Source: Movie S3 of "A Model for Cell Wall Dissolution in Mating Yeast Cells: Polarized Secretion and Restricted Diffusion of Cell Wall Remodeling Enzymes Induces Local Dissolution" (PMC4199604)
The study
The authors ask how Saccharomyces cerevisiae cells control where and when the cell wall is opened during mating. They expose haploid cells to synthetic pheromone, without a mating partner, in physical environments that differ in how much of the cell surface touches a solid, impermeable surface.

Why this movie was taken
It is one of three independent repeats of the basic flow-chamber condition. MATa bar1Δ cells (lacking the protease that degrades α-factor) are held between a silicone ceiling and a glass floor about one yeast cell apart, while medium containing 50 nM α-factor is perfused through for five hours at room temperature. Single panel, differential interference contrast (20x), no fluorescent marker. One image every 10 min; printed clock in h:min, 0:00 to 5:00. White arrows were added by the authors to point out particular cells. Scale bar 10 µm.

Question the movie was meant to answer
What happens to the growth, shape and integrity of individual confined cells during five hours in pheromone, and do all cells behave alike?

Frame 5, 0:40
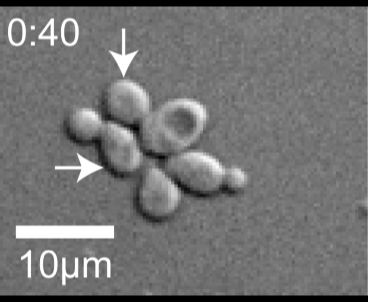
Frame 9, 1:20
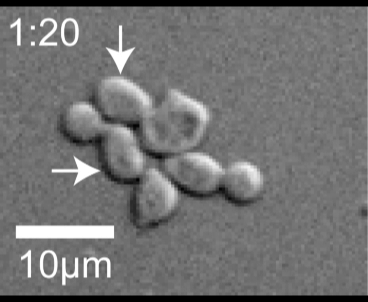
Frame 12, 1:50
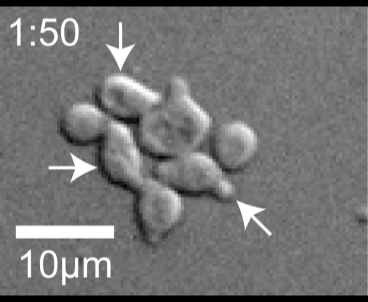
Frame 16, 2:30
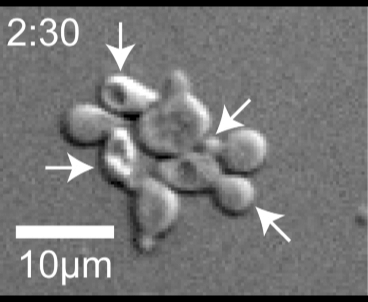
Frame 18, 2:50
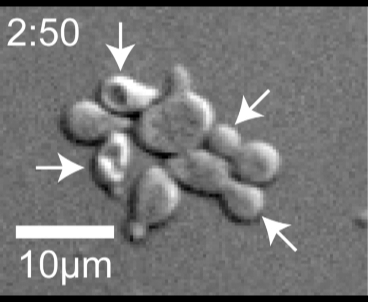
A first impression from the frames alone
The lower cell briefly looks like a collapsed cell, then recovers: possible reversible turgor loss. Seen: at 1:30 the lower cell alone becomes narrower, with a bright ring around an internal depression, much like the later permanent collapses. Its neighbours keep normal contrast in the same frame, which weakens a global focus shift. By 1:40 it is smooth and full-sized, and it survives to 5:00 with a projection. The earlier notes assigned this to tilt or focus, which remains the simplest reading because the cell's axis also changes between 1:20 and 1:40. Inference: it could instead be a small wall breach or transient leak that was resealed. Established knowledge: the cell wall integrity pathway repairs wall damage in yeast, and pheromone-treated cells depend on it. A resealing event would mean that survival depends partly on repair, not only on avoiding wall opening.

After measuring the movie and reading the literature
Pheromone-treated yeast cells briefly shrink, then recover
One confined yeast cell in mating pheromone shrank by about a quarter in a single 10-minute frame, looked like its dying neighbours, then returned to full size and survived; five cells in two repeat movies looked similar but gave weaker or less certain measurements, and why it happens is untested.

First, the limits. The movie has no dye, depth slices or volume marker, one image per 10 minutes, and no pheromone-free control. The cause of what follows is untested.

Yeast cells squeezed between two surfaces in mating pheromone sometimes open their own wall and collapse, which the authors score as death. The first reader saw one cell that seemed to collapse and recover.

The observation holds for that cell. At 1:30, as its projection begins, it becomes smaller and brighter with a ring around an inner dip; it is smooth and full-sized ten minutes before and after. Area goes 15.1, 11.2, 14.3 square micrometres and optical path per pixel rises 1.22-fold, while a neighbour and the background stay steady. A cell that truly dies shows the same change, about twice as strongly, for good. The ring alone means little: a healthy neighbour shows one without comparable shrinkage.

A scan for frames with both less area and more contrast gave 8 hits among 204 usable cell-frames; in this movie the only hit among 33 was the target. By eye six of the eight look like brief collapses: the target, three cells in S2 and two in S1; two hits do not. The S1 and S2 effects are weaker and the area measure by itself is noisy. Four of these five look-alikes carry no death arrow; the fifth recovered and died about an hour later.

Real loss of volume is the best reading (about 0.6). Both axes of the target shorten, by 11% and 17%, whereas simple tilting or rolling should shorten mainly one; its axis turns only in the following frame. Tilt remains possible because the cell did move. A leak that closed is a narrower inference (about 0.3): deaths here are osmotic lysis, but the summed contrast does not fall below baseline, so no loss of contents is shown. Four of six events share the 1:30 frame in independent movies, so a chamber disturbance acting on susceptible cells is another rival, although controls did not respond.

The source paper does not describe recovery. Fig 3C at 90 min shows the S1 cells unmarked; Figs 4-6 give endpoints and dead fractions. It proposes that survivors may carry small holes. The nearest paper, Curtis and Lew 2025, saw cells shrink and re-swell in mating fig2 mutants. What is left as new is the same appearance without a mating partner.

Decisive test: 10-30 s imaging with depth slices, a cytosolic fluorophore, a membrane-impermeant dye and wall-repair mutants.

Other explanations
1. Tilt or roll out of plane, about 0.2. For: cluster-edge cell; centre moves about 4 px between frames 10 and 11 and the axis turns 11 degrees, so it did move; tilt also conserves summed path. Against: simple tilt should shorten mainly the long axis and simple roll mainly the short one, but both shorten (11% and 17%); the turn comes after, not during, the shrinkage; chamber one cell high. Not excluded.
2. Local focus or vacuole appearance, about 0.1. For: rings without shrinkage (right mother frame 8). Against: the target's outline shrinks.
3. Shared chamber disturbance near 1:30, about 0.1. For: the target, 2 of 2 S1 cells and 1 of 3 S2 cells, that is 4 of 6 by-eye events, fall in frame 10 of independent movies. Against: controls unchanged in that frame (right mother 0.96, S2 round cell 1.00); two S2 events are at 2:00. It could trigger susceptible cells.
4. Regulated water or ion efflux without a hole: not separable from a leak; part of the 0.6.
5. Codec, splice or overlay artefact: negligible.

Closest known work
Nearest: PMC12363806 (Curtis & Lew 2025 preprint; opened by keyword). In fig2 x fig2 mating pairs 'some cells appeared to shrink and then re-swell', read as partial cytoplasm loss through transient wall gaps; aga1 fig2 crosses may show 'partial and reversible lysis'. Same: shrink and re-swell in pheromone-responding budding yeast. Left as new: the appearance in partner-free MATa bar1 cells (FIG2 not deleted in the listed genotype) in a confined chamber, in one clear cell and five weaker ones.
PMC5790295 (Banavar 2018; opened by keyword): tip piercing and terminal lysis of projections; no recovery in the passages read.
PMC12975127, PMC13564130 (abstracts only): repair after plasma membrane or laser damage in budding yeast. Kono 2012, only as cited in PMC12363806.
PMC4199604: source paper.

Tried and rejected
Global focus, gain or medium change: rejected. Bright ring as sufficient evidence: rejected. Area dip alone as detector: rejected, too noisy. Neighbour lysis as trigger: two events follow an adjacent death by one frame, but in S3 no neighbour dies before 1:50. Summed optical path to separate tilt from shrinkage: both conserve it. Failed contours not used: S3 large top and left daughter; S1 leftmost, topmost and right-bud cells. First transient detector: its highest S3 hit was at an arrow overlay, the target next among frames 9-11. Two automatic hits show no clear ring by eye and are not counted. S4 recoveries after washout: too coarse.

